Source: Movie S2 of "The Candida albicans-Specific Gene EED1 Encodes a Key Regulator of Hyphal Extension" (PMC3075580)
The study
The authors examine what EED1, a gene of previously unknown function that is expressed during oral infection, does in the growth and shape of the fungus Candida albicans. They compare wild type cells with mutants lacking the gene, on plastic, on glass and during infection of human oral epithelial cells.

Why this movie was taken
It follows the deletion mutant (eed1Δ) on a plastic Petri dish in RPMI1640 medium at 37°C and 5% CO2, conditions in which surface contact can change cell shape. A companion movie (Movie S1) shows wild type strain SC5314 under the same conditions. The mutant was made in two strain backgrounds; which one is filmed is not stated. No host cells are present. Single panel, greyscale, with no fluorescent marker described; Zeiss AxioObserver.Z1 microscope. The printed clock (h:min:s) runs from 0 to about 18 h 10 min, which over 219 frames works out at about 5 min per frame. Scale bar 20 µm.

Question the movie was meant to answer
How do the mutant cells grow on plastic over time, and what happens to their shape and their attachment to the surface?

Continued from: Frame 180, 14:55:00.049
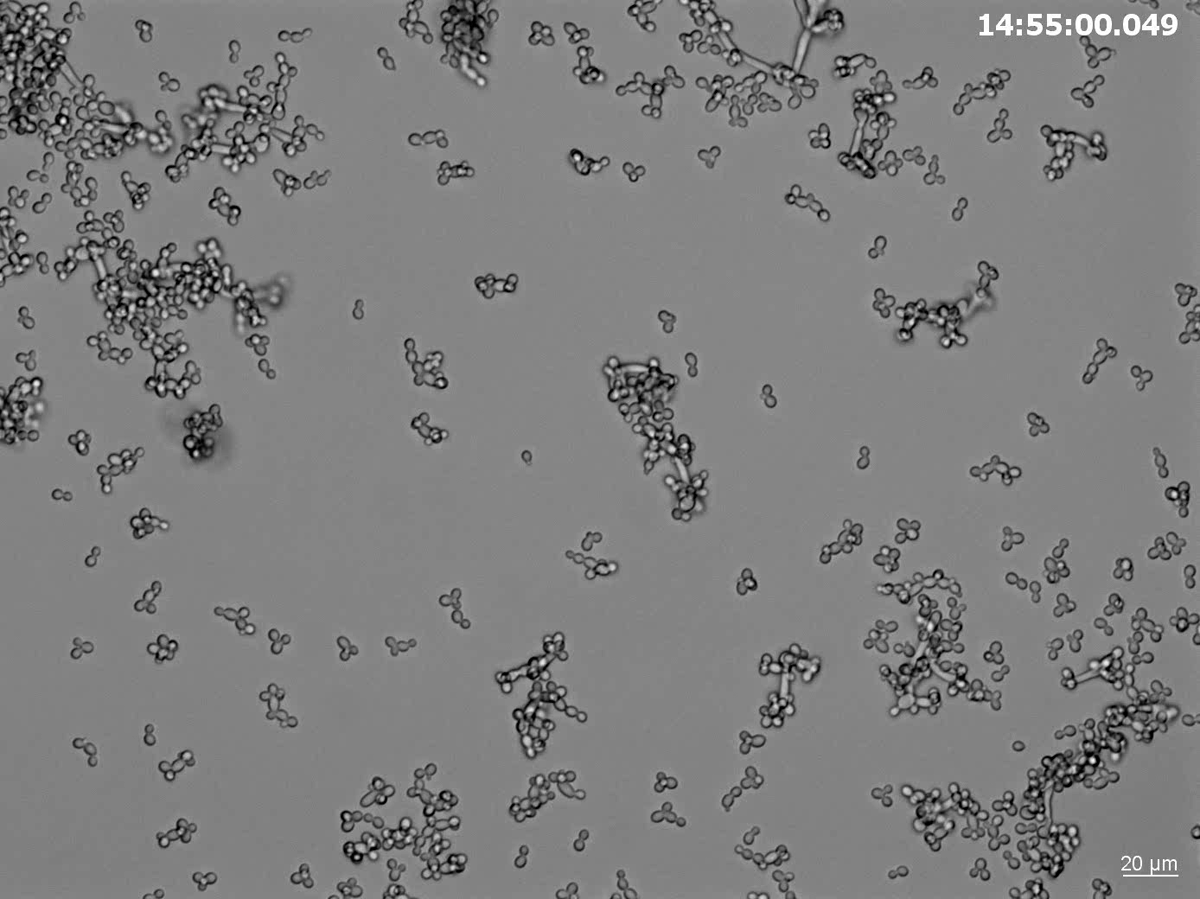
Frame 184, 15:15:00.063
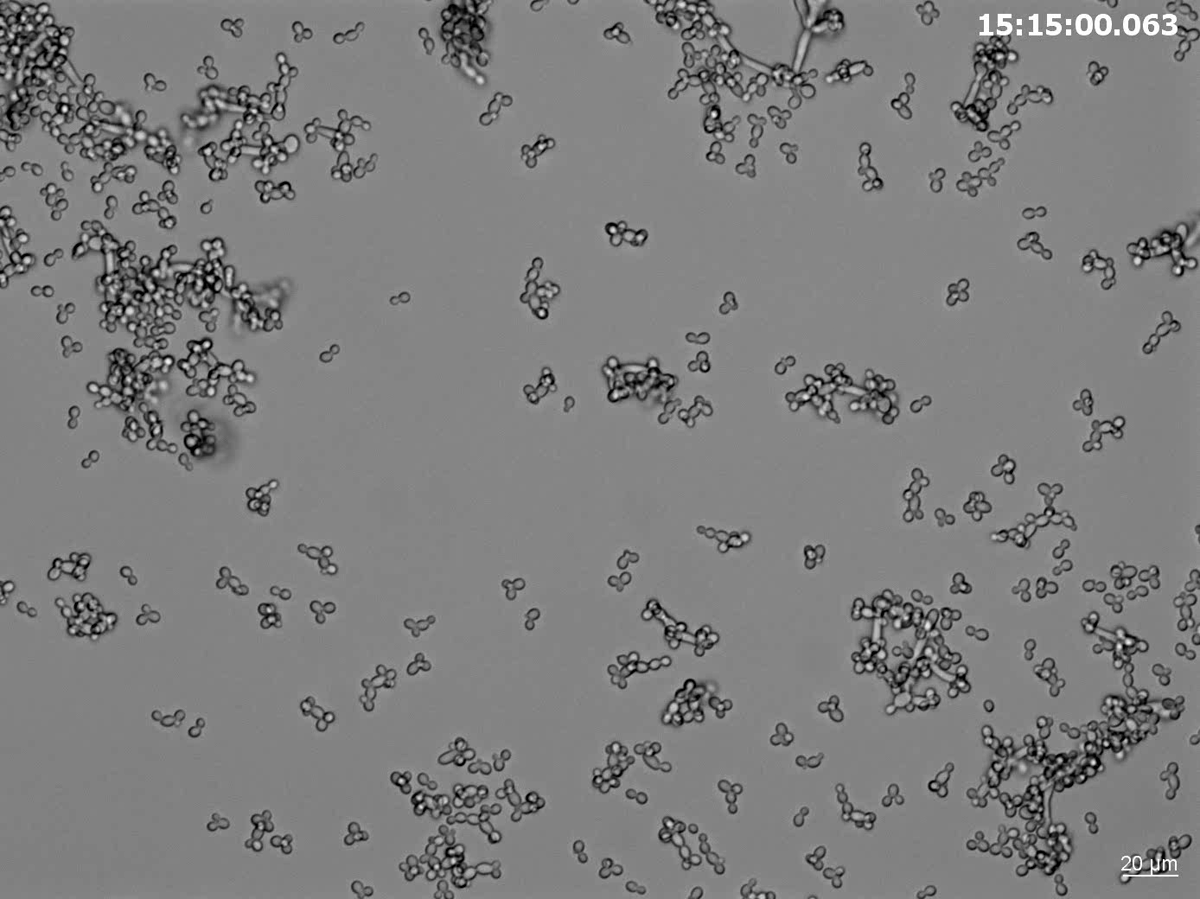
The mutant's clumps keep breaking down into smaller drifting units, so weak cohesion now shows between cells as well as against the plastic. A drifting composite below the centre separated into three: its tube-bearing part pulled away by about 15:00, and a budded chain had parted from the remaining clump by 15:15. Whether septa were cleaved or the pieces had only been touching cannot be resolved.

The group I left touching the central cluster did not hold: it was free by 15:00 and moved on at about 3 µm/min, while the cluster stayed put. By 15:15 a small budded group also sat clear of that cluster's edge, probably released from it.

Clusters still trap passers-by. A T-shaped, tube-bearing group lodged on a lower-right cluster by about 15:10, while a loose budded chain beside that cluster departed. Rigid tubes may simply snag, so capture need not mean adhesin bonding. The left-hand cluster also caught a group. None of the dispersed yeast shows a new long tube.

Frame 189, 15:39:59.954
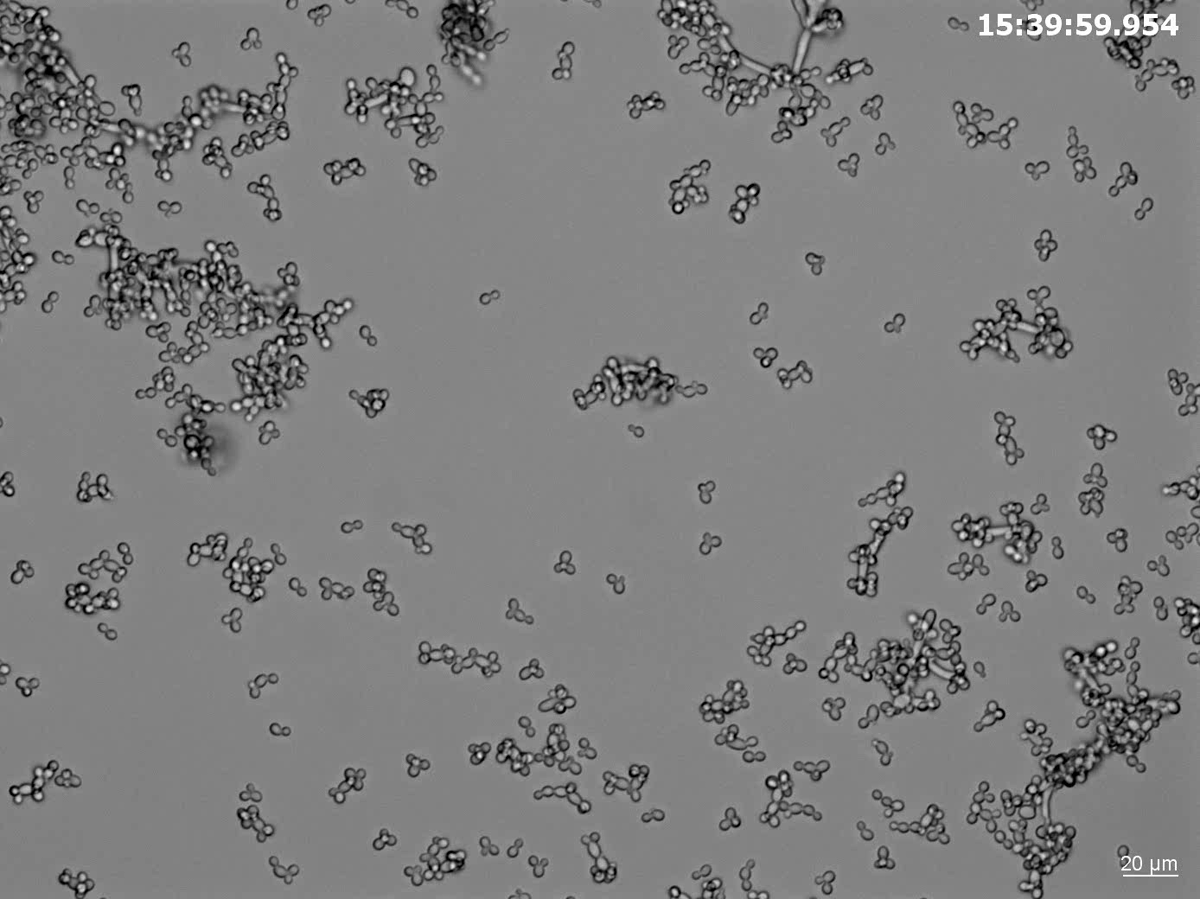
The mutant population keeps exchanging pieces, and capture still looks like snagging in a flow, not stable bonding. One lower-right cluster shows both directions: the tube-bearing group lodged there swung round to its downstream side, parted by 15:30 and drifted off at about 3 µm/min. A budded clump then reached the same cluster by 15:35 and now merges with its edge. The rotation before release suggests a single remaining contact acting as a hinge.

A faster tube-bearing group caught up with a slower budded chain, and the two now touch. Such differences in speed could bring dispersed groups together without any active aggregation.

The central cluster held position again and gained a chain at its edge. A large budded mass that had drifted in from the left slid beneath the left-hand cluster at about 2 µm/min and now moves with a branched budded arm at that cluster's lower edge. An upper-left piece separated by about 15:35. Budded groups remain yeast-like, with no new long tubes.

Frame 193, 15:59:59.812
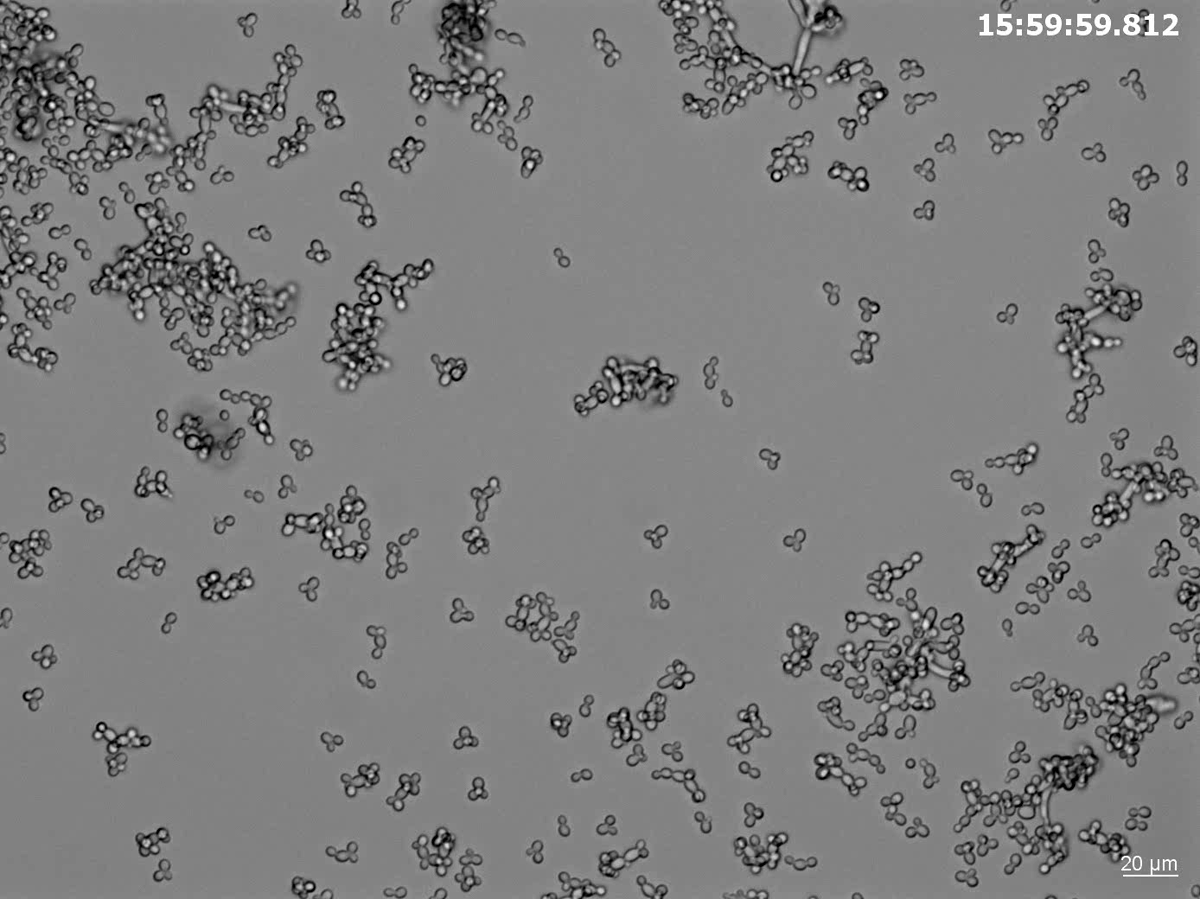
The mutant's drifting budded mass has now passed the left-hand cluster and carried a branched arm away with it. Both were clear of the cluster by about 15:50 and moved off together, so the arm's hold on the passing mass outlasted its hold on the cluster where it had rested. They travel at about 2 µm/min, slower than some smaller tube-bearing groups, so friction or residual contact with the plastic probably also sets speed. A small out-of-focus clump just below stayed put, so anchoring still varies between neighbours.

At lower right, a budded piece pulled away at roughly 2 µm/min and the remaining cluster divided into two. The tube-bearing group that had caught a chain parted from it, and the chain at the central cluster's edge has come free while that cluster held. A drifting group lodged on the top cluster. Contact thus remains mostly transient, and the yeast-like groups show no new long tubes.

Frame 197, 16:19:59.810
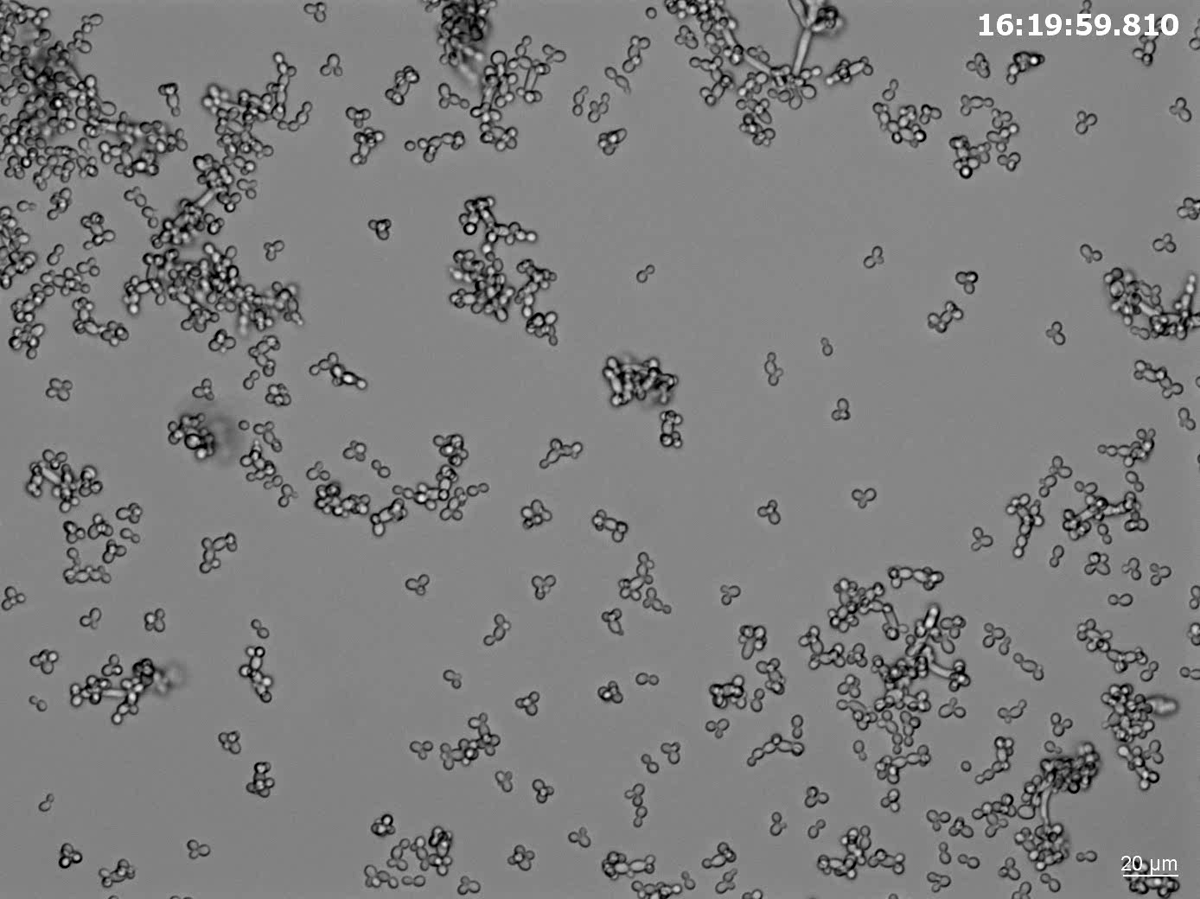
The mutant's dispersal remains a cycle of brief capture and release, with no shift back to tube growth. The large budded mass and its branched arm now drift steadily at about 2.5 µm/min, slightly faster than while they rubbed past the left-hand cluster. The mass has held together, and probably overtook a small budded group that now sits on its leading side.

The left-hand cluster is coming apart: its tail shed a budded group by about 16:10, and its tube-bearing upper part swung and by 16:20 was barely joined to the rest, reaching the neighbouring cluster instead. The out-of-focus clump below stayed put.

Below them, a short-tube group parted from a budded crescent by 16:05, then a faster clump closed up behind, leaving a loose row. Unequal drift thus gathers cells temporarily. Two tube-bearing groups entered from the left, so immigration still inflates numbers. Dispersed cells remain yeast-like.

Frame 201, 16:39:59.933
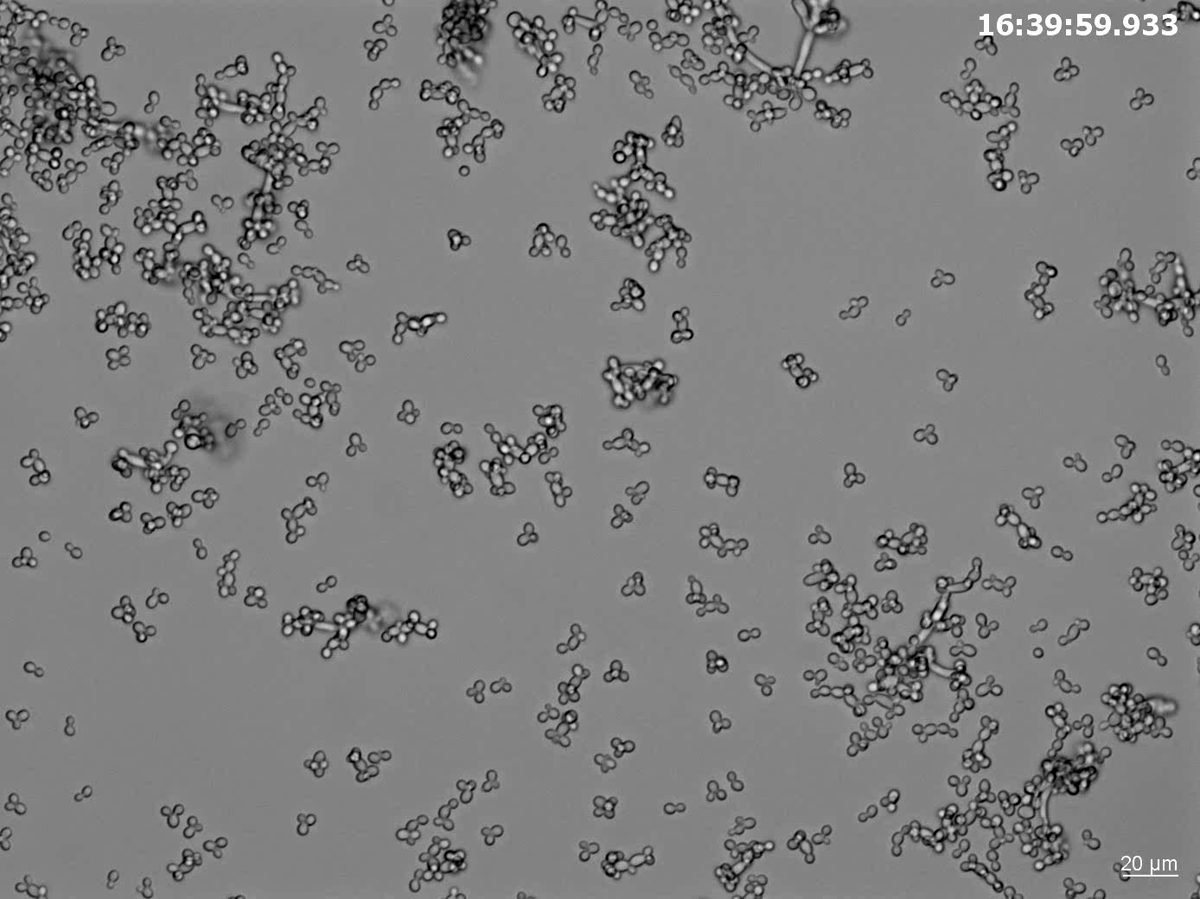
The mutant's largest drifting mass is now shedding pieces too, so its cohesion is only partial. It still travels at about 2.6 µm/min, but a budded group parted from its trailing side by 16:30. A small group touching its lower edge moved more slowly and was left behind by 16:35, so that contact was probably only a push. A budded crescent on its leading side still travels with it.

In the left-hand cluster, the tube-bearing upper part hung on until about 16:35, then parted from the parent by 16:40 and now touches only the upper neighbour. The loose row below bunched up, split and lost a chain. Elsewhere, a tube-bearing group moving at about 4 µm/min closed on a chain at about 3 µm/min, and another reached the out-of-focus clump. That clump and the central cluster stayed put, though a small group drifted away from beside the latter. The dispersed cells still bud without new long tubes.

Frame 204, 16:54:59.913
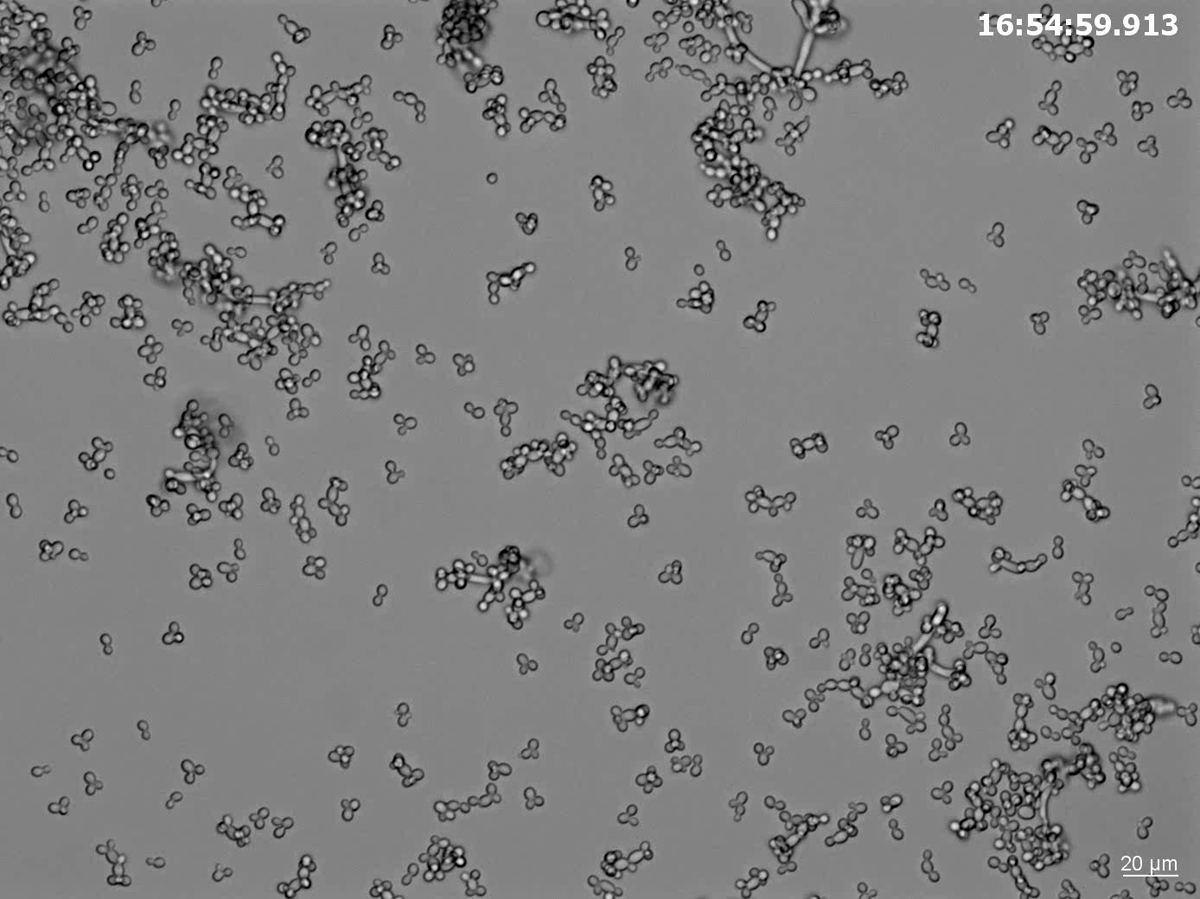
The mutant's anchored tube-bearing clusters now act mainly as obstacles that catch drifting yeast. The largest mass crossed at about 2.8 µm/min, bent, and now rests against the upper cluster with the upright tube; its crescent parted at 16:50 and touched it again by 16:55. The central cluster caught part of a budded row around 16:50; the row broke on contact, and its trailing piece closed up with the group behind. At the right edge, a small group also lodged.

Release continues in parallel. At lower right, the budded chain at the end of an old tube parted by 16:45 and drifted away while the tube held; septum cleavage would explain this, unless the chain was only touching. The left-hand tube-bearing part that hung on its upper neighbour is now free.

The tube-bearing group I saw closing on a chain kept contact as the chain swung to its flank. Another, at the out-of-focus clump, pivoted but stayed, so some captures last at least 15 minutes. No dispersed group shows a new long tube.

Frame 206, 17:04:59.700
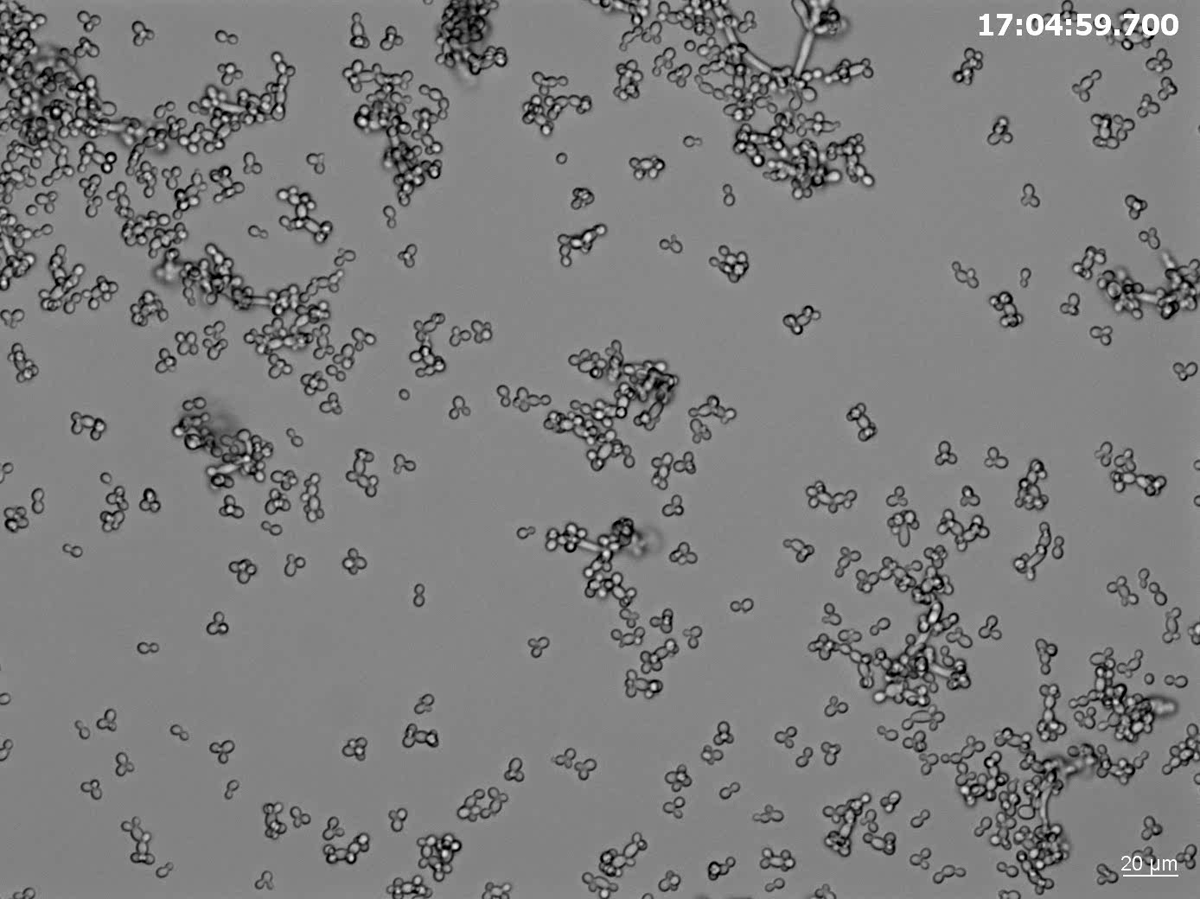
The mutant's captured groups are pivoting more than they are fixed, which suggests a few contacts hold each piece while flow turns the rest. The large mass at the upper cluster kept its upper contact as its free arm swung downstream through a steep angle. At the out-of-focus clump, the tube-bearing group has swung from below to the downstream flank, so that capture has lasted about 25 minutes.

The trailing piece of the broken row, still separate from the central cluster at 17:00, had met its edge by 17:05. Budded clumps also gathered around the tip of the upright tube at lower right. The free tube-bearing group below centre moved at about 4 µm/min and closed on a slower budded row. One unbudded cell drifted at about 2.6 µm/min, faster than a nearby pair, so group size alone does not set speed. Another tube-bearing piece, freed from the left-hand cluster, drifts toward the top cluster at about 2 µm/min. No new tubes appear.

